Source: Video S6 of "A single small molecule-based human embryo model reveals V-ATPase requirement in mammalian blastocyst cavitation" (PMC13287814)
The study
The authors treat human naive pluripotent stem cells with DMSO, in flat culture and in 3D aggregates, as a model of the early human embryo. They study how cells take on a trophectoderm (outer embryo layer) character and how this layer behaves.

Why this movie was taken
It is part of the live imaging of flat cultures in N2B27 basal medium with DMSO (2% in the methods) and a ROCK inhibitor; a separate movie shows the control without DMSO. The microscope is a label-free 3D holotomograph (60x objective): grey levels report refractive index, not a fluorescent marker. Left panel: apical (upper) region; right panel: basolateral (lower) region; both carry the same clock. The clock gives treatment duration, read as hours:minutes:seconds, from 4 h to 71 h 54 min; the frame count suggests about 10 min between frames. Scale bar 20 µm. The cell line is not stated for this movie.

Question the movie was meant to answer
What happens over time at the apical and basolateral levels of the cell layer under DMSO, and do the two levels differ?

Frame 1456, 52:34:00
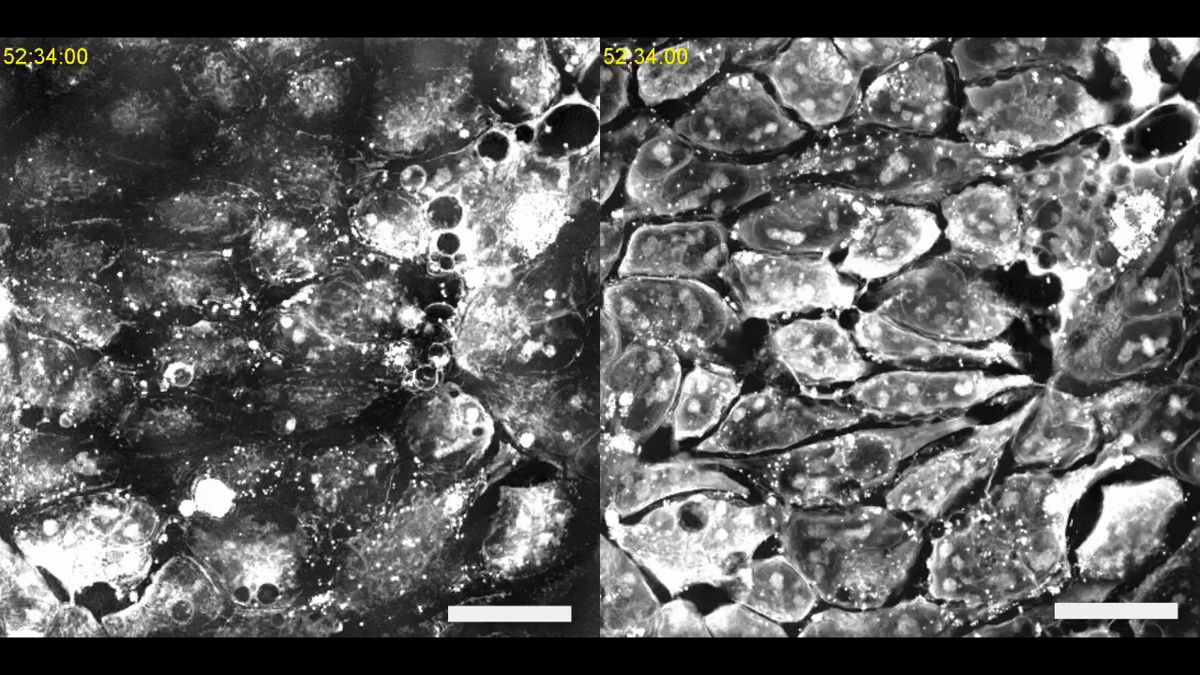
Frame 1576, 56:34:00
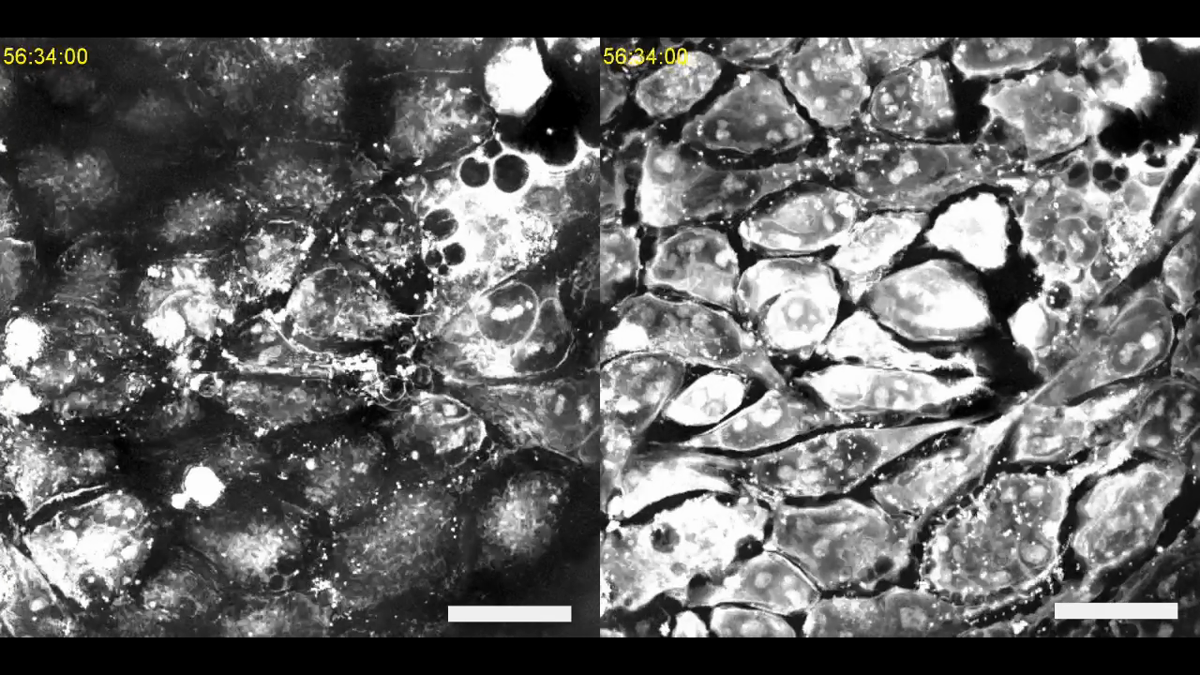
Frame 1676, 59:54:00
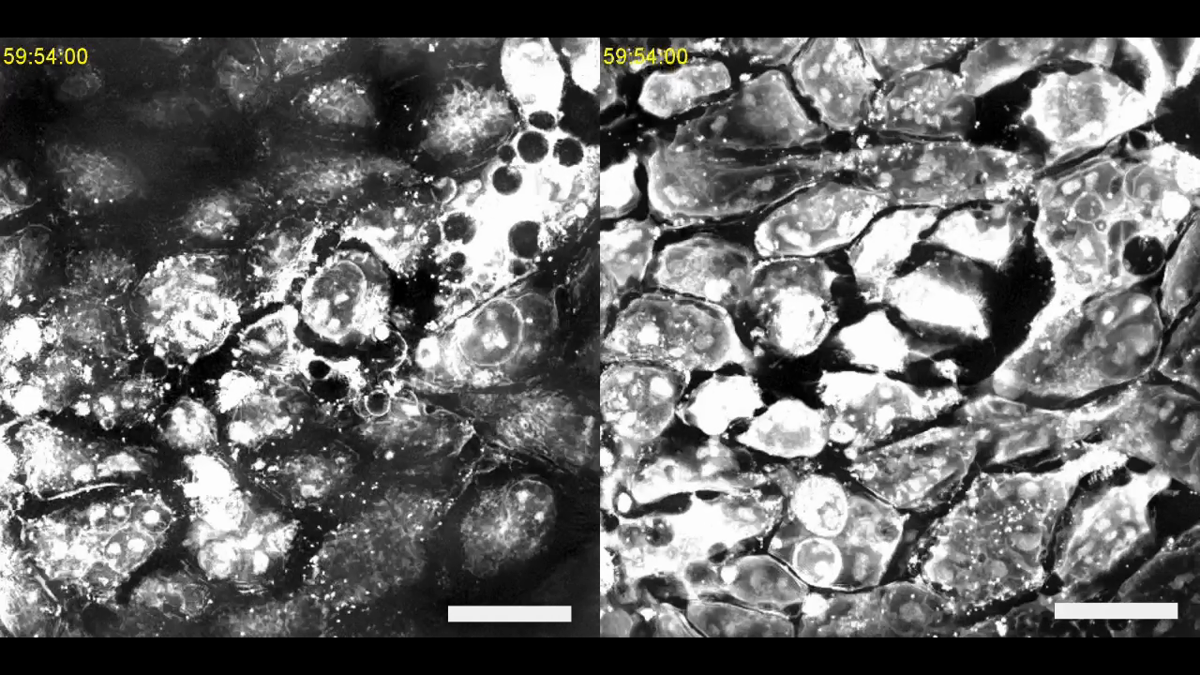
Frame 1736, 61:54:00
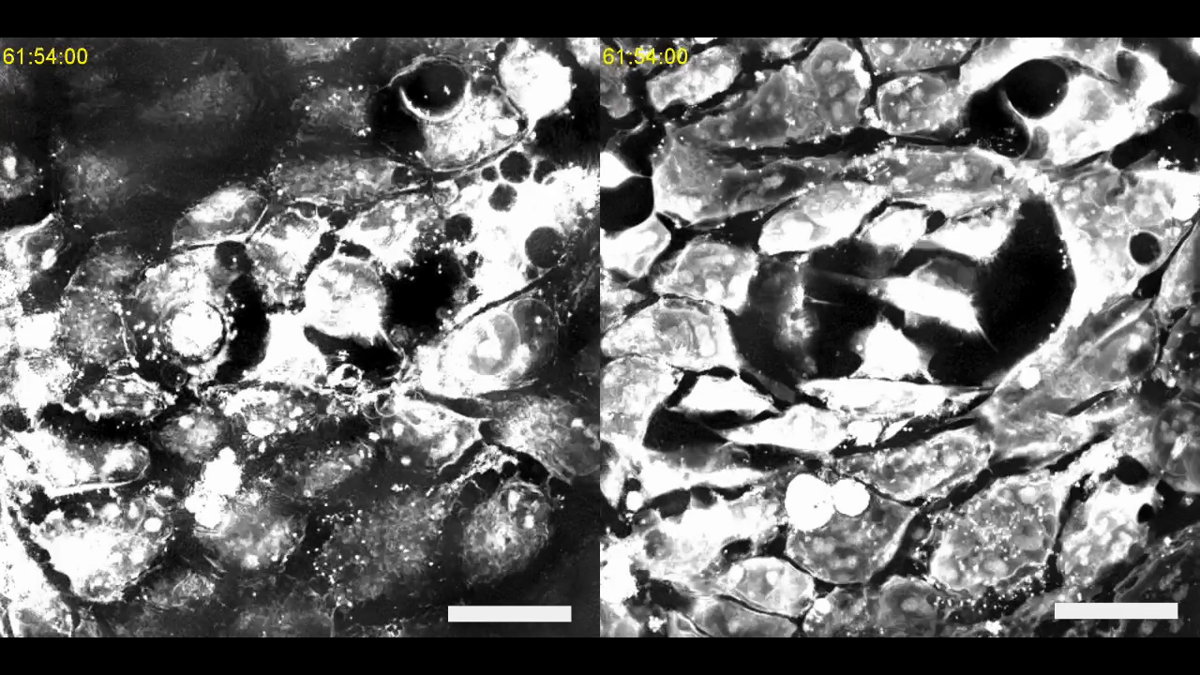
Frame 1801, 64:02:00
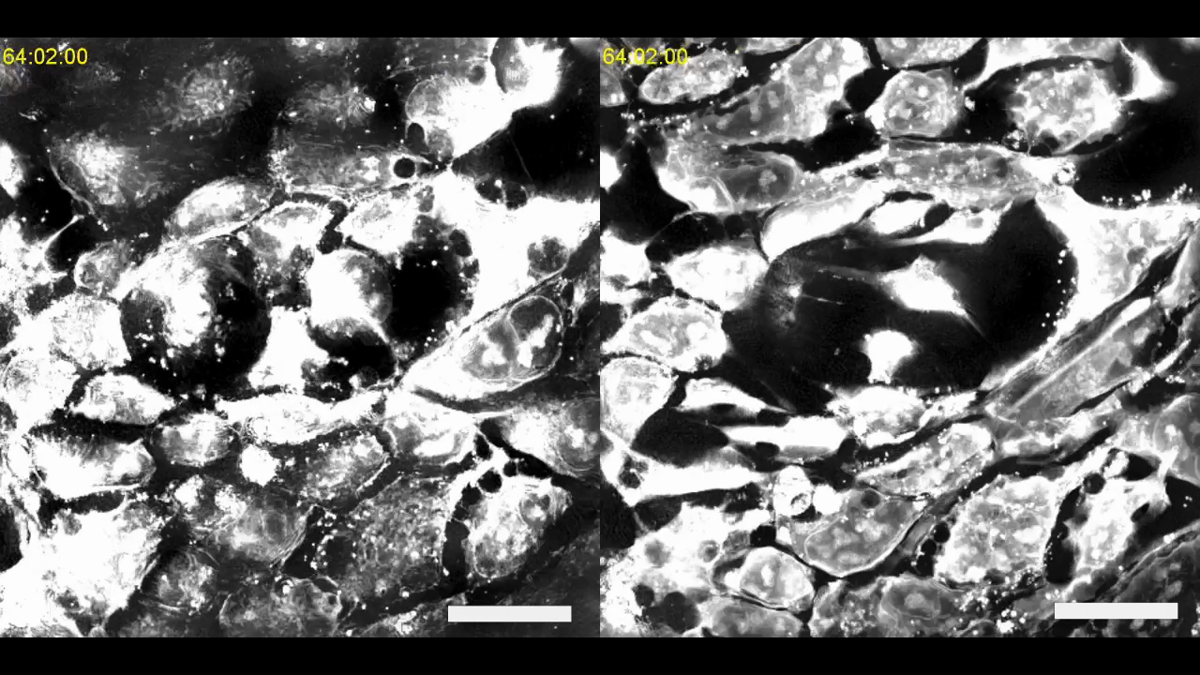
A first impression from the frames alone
Cells switch from pointing at the node to wrapping around the pocket. Seen: at 44-54 h several tapered cells converge on one basolateral node, like a rosette. By 62-69 h slender cells beside the same region lie along the pocket's curved border, and the far wall is a smooth arc. Established: rosettes often precede lumens, and a pressurised lumen stretches its lining cells tangentially. Inference: a radial-to-tangential switch is an orientation readout that could separate lumen inflation from simple retraction, where cells should stay radially pulled. The notes treat the two geometries separately and not as a transition.

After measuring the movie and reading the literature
Cells did not turn; the cavity grew past
Cells that seemed to switch from pointing at a gap to wrapping around a cavity mostly kept their direction: in this one field, none of five node-pointing cells was seen to turn, and the cavity opened among them and grew alongside.

Tests that could not be run come first: there is no puncture, junction stain or full z-stack, so pressure and sealing are untested. One pocket in one field was analysed.

The first reader saw tapered cells pointing at a basolateral node at 44-54 h and slender cells along a curved pocket at 62-69 h, and proposed that cells turn as a lumen inflates. Both pictures are in the movie. The turning is not: of five outlined cells that pointed at the node, none was seen to turn. A and K lie beside the pocket later and still point at the old node, within 7 and 2 degrees. B retracts and rounds. C is left hanging inside the pocket. D cannot be followed beyond frame 1641.

The reason is geometry. The node lies at the right-hand tip of the later pocket and the fan comes from the left, nearly horizontal. The pocket opens at the node and extends left, its left edge moving from x=390 to about 104 px while the right wall shifts little. A cell at the lower edge of the fan finds itself alongside the pocket without turning. Texture agrees: alignment of the lower ring with the future border was 0.75 at 39 h, 0.71 at 44-54 h and 0.71 at 63-69 h. The measure responds to rotation, since turning the patch 90 degrees gave -0.56. This meets the first reader's own refutation test for the lower and right borders.

Some results favour the original claim. Whole-ring alignment rises from 0.38 to 0.52 and the top from 0.37 to 0.63, though the top gain shrinks to 0.06 in a wider ring set further out. Among the three upper cells, H ends tangential but had no axis after mitosis, F was already 14 degrees from the border direction, and G gained nothing (41 to 39 degrees). Four of eight cells (F, G, H, K) became narrower. The right wall also smooths, with fit error falling from about 9-14 to 2-3 px, though it had been 2.6 px at one earlier frame. Pressure or edge tension could each do this.

Among three other movies the pattern was not found, but only S3 reaches the cyst stage, and its test was weak. The paper plots microlumen area and cyst number and size, and no orientation measurement was found in the parts viewed. Stretched cells in domes are known. Limits: hand outlines, rising saturation, and a jump near frame 1665.

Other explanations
(a) True radial-to-tangential turning under lumen pressure, about 10%. For: gain at the top and left and in the whole ring; H ends tangential; F gains 12 deg. Against: 0 of 5 node-pointing cells turned; bottom and right show no net change; F was already tangential, H had no axis, G gained nothing. (b) Retraction leaving a hole with a taut edge, about 45% as the cause of cavity shape; compatible with the lead. For: B rounds, C hangs on thin processes. Against: cells are still seen at the apical level over the pocket at 62-66 h; paper reports sealed apical junctions. (c) Edge effect: texture near any smooth border follows it. The top gain shrinks from about 0.5 to 0.06 as the ring is moved out and widened. (d) Depth or focus change: possible near frame 1665; it would not readily leave bottom alignment constant. (e) Smooth wall as proof of pressure: not decisive, since edge tension also gives a concave arc.

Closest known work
Nearest opened: PMC10690596 (passages): cells in epithelial domes are highly stretched, with larger apical area, stiffness and tension related to area. Same: cells narrow or flatten around fluid. Differs: other cell type, no in-plane orientation seen. What is left as new: only that 4 of 8 cells at one asymmetric pocket became narrower in section (F, G, H, K), cause untested. PMC13287814 (source, opened): same cavities, no orientation analysis found. PMC10247533 (passages): wedge-shaped cells in rosettes that open a central lumen in mouse axial mesoderm; here the focus is one-sided and the pocket is not centred on it. PMC8096435 (passages): introduction describes surface cells stretched as they become trophectoderm. PMC10656516, PMC7062744 (abstracts only): hydraulic microlumens; rosette before lumen in Kupffer's vesicle.

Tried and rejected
Whole-ring alignment alone rises (0.38 -> 0.52) and would have favoured the claim; by sector the gain is at the top and left. Sliding the ring to random places gave 0.28±0.12 (frame 1457) and 0.29±0.20 (1841), so whole-ring values at those frames (0.42, 0.49) do not stand out. My first statement that F, G and H all flatten along the border was too wide: G stays 39 deg off the tangent. Pocket area jumps where gaps merge, not used as a rate. S3 gave no usable signal. Not possible here: puncture, junction stains, full z-stacks.

